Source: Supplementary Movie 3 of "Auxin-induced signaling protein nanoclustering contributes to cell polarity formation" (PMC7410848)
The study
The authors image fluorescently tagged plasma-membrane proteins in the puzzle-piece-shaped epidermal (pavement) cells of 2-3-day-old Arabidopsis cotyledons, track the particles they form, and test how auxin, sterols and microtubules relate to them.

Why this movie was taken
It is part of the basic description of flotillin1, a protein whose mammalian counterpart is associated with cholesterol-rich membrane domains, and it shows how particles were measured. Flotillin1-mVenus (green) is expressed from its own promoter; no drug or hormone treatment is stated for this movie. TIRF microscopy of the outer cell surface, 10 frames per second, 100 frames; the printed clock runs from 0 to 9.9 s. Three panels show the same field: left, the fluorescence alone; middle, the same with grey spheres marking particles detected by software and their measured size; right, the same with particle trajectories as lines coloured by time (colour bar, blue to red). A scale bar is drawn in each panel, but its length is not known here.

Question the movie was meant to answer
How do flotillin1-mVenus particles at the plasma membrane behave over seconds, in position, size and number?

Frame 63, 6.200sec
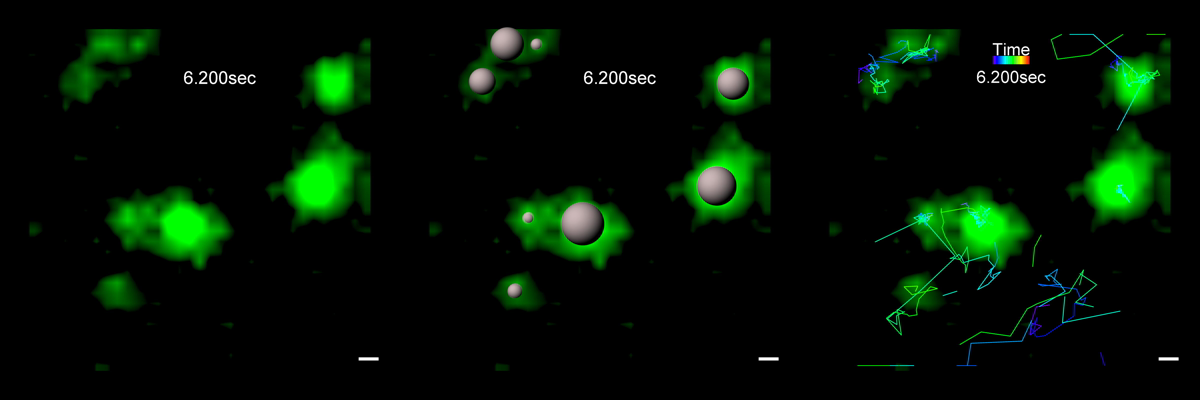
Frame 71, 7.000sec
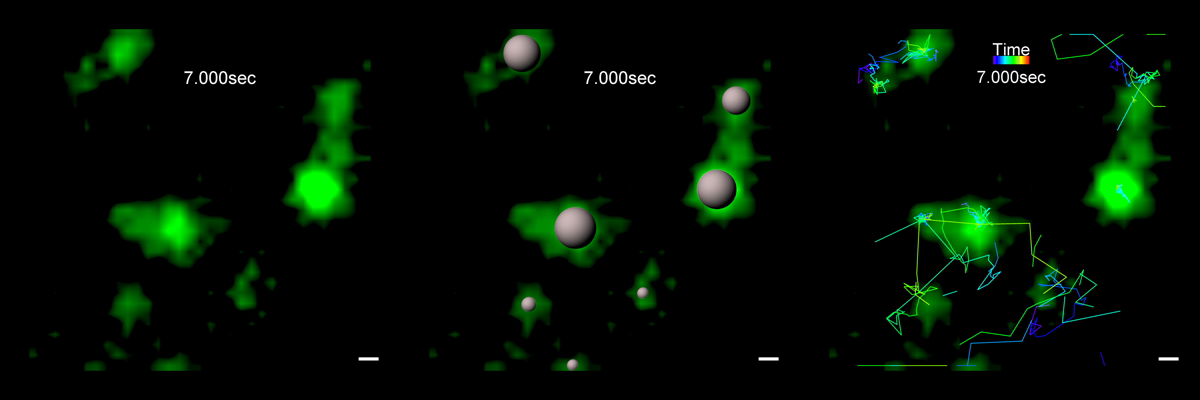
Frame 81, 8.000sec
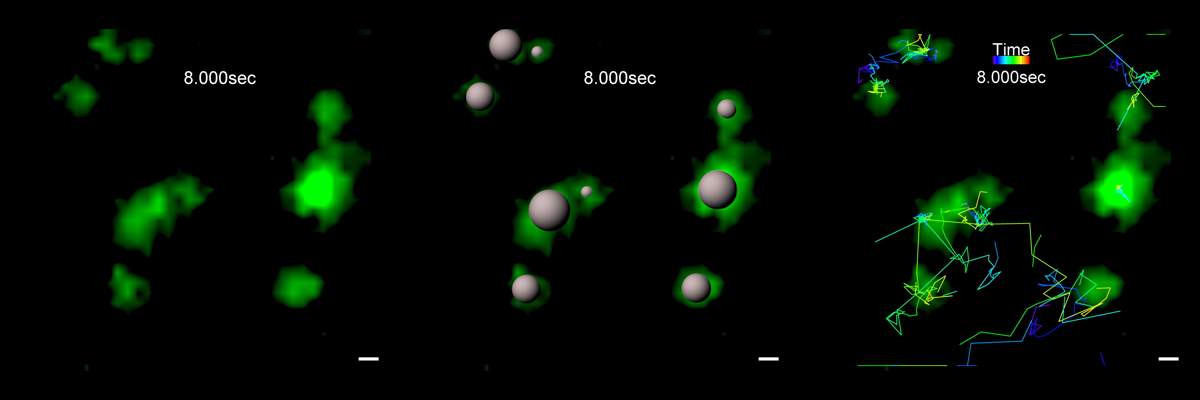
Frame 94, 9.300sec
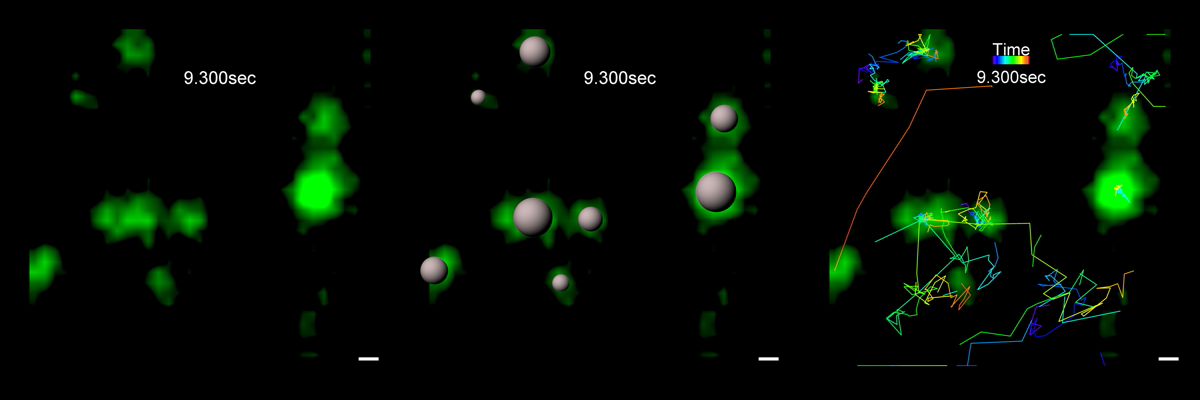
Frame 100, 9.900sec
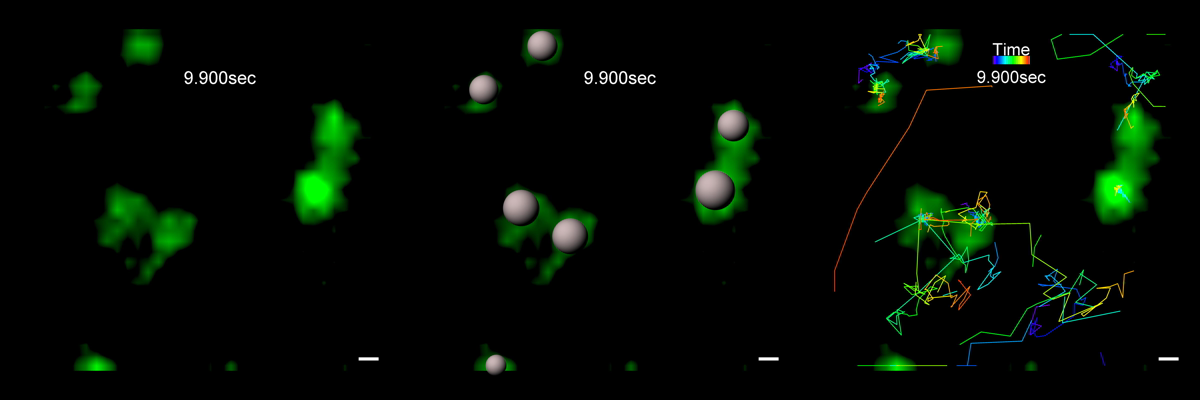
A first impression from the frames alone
One flotillin1 particle pauses, then crosses the field on a smooth bent path at micrometres per second. Seen: a compact particle appears at 8.7 s where nothing was detected before and barely moves until 8.8 s. It then covers about 3 µm in roughly half a second with no reversal and leaves at the field edge by 9.4 s. Signal along the route (at the upper-left pair at 9.0 s, at the field edge at 9.3 s) makes an identity swap less likely than for other long tracks. Clusters it passes stay in place. Established: lateral diffusion of plant membrane proteins is usually far slower. Inference: this is a vesicle or endosome carrying flotillin1 just under the membrane, moved by actin-myosin or streaming, so the 'membrane particle' population measured here mixes two compartments. The pause, launch and bend suggest capture on a track rather than free drift.

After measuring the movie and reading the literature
One flotillin1 spot runs stop-and-go
In one Arabidopsis leaf cell, one bright flotillin1 spot appeared and travelled several micrometres in jumps and pauses at about 2-3 micrometres per second, more like a carried vesicle than a patch drifting in the membrane, although what carries it was not tested and the movie's clock runs twice too fast.

What cannot be tested comes first: there is no depth measure, no actin or endosome marker, no inhibitor, and no second flotillin1 cell. The finding is one event in one cell.

That event is real. In Movie 3 a compact spot appears beside the upper-left pair, stays for two frames, then occupies a series of new places until it leaves at the edge, 2.7 µm away.

The timing needed correcting. Movie 3 is a crop of Movie 2: comparing every frame with every other shows each Movie 3 frame matching two Movie 2 frames throughout (slope 2.003, 100 of 100 frames), most likely as their average. Movie 2's clock agrees with the Methods. Movie 3 therefore covers about 20 s while its clock shows 10, and speeds read from it are doubled. The two movies are also not independent.

Movie 2 supplies the missing in-between frames and the area beyond the edge. The spot is there at each 100 ms step, usually as the only candidate nearby. It does not glide: it dwells for 0.2-0.4 s and jumps 0.3-0.7 µm. Over 1.9 s it covers 5.1 µm, 3.7 µm net, with an MSD exponent of 1.72. Blinking of separate clusters does not explain this.

Diffusion is the harder rival. At the published fast Flot1 peak (0.08 µm2/s) no simulated walk in 200,000 matched it; at 0.3 or 0.6 about 1 in 2,000 or fewer did, and the blind track of this event outran the longest in all 30 simulated movies, narrowly at the highest D (4.72 against 4.63 µm). It was, however, picked after looking, from a movie with 354 tracks of seven frames or more.

The same simulations removed a wider claim. The blind search flagged 12 directed runs in Movie 2. Shuffling frames gave 0-1, but diffusion at 0.15 µm2/s gives 3-14 and at 0.3 gives 28-46. The other 11 are therefore not evidence of a carrier class. The TMK1 and ROP6 movies gave none at the main setting, but they are one cell each, sparser, and change with threshold.

The best reading of the one event is a flotillin1-bearing vesicle or endosome moved beneath the membrane. Flot1 endosomes are known in this tissue (PMC7084554, the nearest paper). Actin-myosin haulage and streaming are inferences that these data cannot separate.

The source paper draws the track without remark and pools particles as diffusion coefficients (Figs 4 and 6, Supplementary Fig. 5). Moving plant endosomes are ordinary. The more practical finding is that Movie 3's clock is off by two.

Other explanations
1. Fast diffusion of a membrane nanocluster, picked as the extreme of many tracks: about 15%. For: the paper reports a fast fraction; control D values reach about 0.2-0.3 µm2/s, a range where simulated movies give 3-46 directed runs, some to 3.7 µm. Against: this event's combination of distance and directedness is about 1 in 2,000 per 20-frame track even there, and few tracks are that long.
2. Sequential blinking of separate clusters: about 5%. For: many flashes; Movie 2's tracker breaks the run into two tracks. Against: one spot at successive new positions without gaps. Frame-shuffled nulls (0-1 runs against 12) also argue against blinking, but that null destroys all persistence and cannot exclude diffusion.
3. Passive streaming rather than motor haulage: about 30%, inside the carrier reading; not separable here.
4. Out-of-focus autofluorescent organelle: about 4%; no spectral control.
5. Drift or rendering artefact: about 1%; resident clusters stay fixed. The doubled clock changes speed, not existence.

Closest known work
PMC7084554 (opened by passages): nearest. Flot1-GFP tracked by VA-TIRFM in Arabidopsis; cotyledon epidermis shows Flot1/FM4-64 endosomes. Same protein; two diffusion populations (0.001 and 0.08 µm2/s), 'long-distance' motion peaking near 0.5 µm. Left as new: one stop-and-go run of several micrometres at about 2-3 µm/s seen in the TIRF layer, not found in passages read. Li et al. 2012 (Plant Cell), cited there for clathrin-independent Flot1 endocytosis, was not opened and may show it.
PMC6052134 (opened by keyword): Arabidopsis Flot2 interactors and trafficking links; no such run in passages read.
PMC4860783 (abstract opening only): plant endosome streaming, different markers.
PMC5383397 (abstract opening only): FLS2 and BRI1 nanocluster tracking.

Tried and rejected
Claim that 11 further directed runs repeat the event: withdrawn. Frame shuffling gave 0-1 against 12, but Brownian simulation with Movie 2's own track starts and lengths gave 0 at D 0.03, 0-2 at 0.08, 3-14 at 0.15, 28-46 at 0.3 and 33-42 at 0.6. In the montage the next two (frames 16-30 and 1-14; 3.1 and 3.0 µm, straightness 0.94) follow a visible spot in many panels; most others cross crowded or overlay-covered areas. A fast run seen by eye at frames 71-76 was not recovered as such by the blind search.
Claim of absence in TMK1 and ROP6: weakened. Zero at the main setting with 18 and 17 of 20 injected runs recovered, but injected spots were bright; at lower thresholds Movie 5 gave 1-2 (null 0-1) and Movie 6 0-4 (null 0-8). Spot density is about half of Movie 2's.
Assumed shared clock: event absent from Movie 2 frames 82-100, no constant offset found; all-against-all comparison gave the factor of two. A check returned nothing. Repeated frames excluded in Movie 2 (adjacent correlations odd/even 0.940/0.939, maximum 0.964). Movie 2's scale bar disagrees with the stated pixel size by 23%, unresolved.

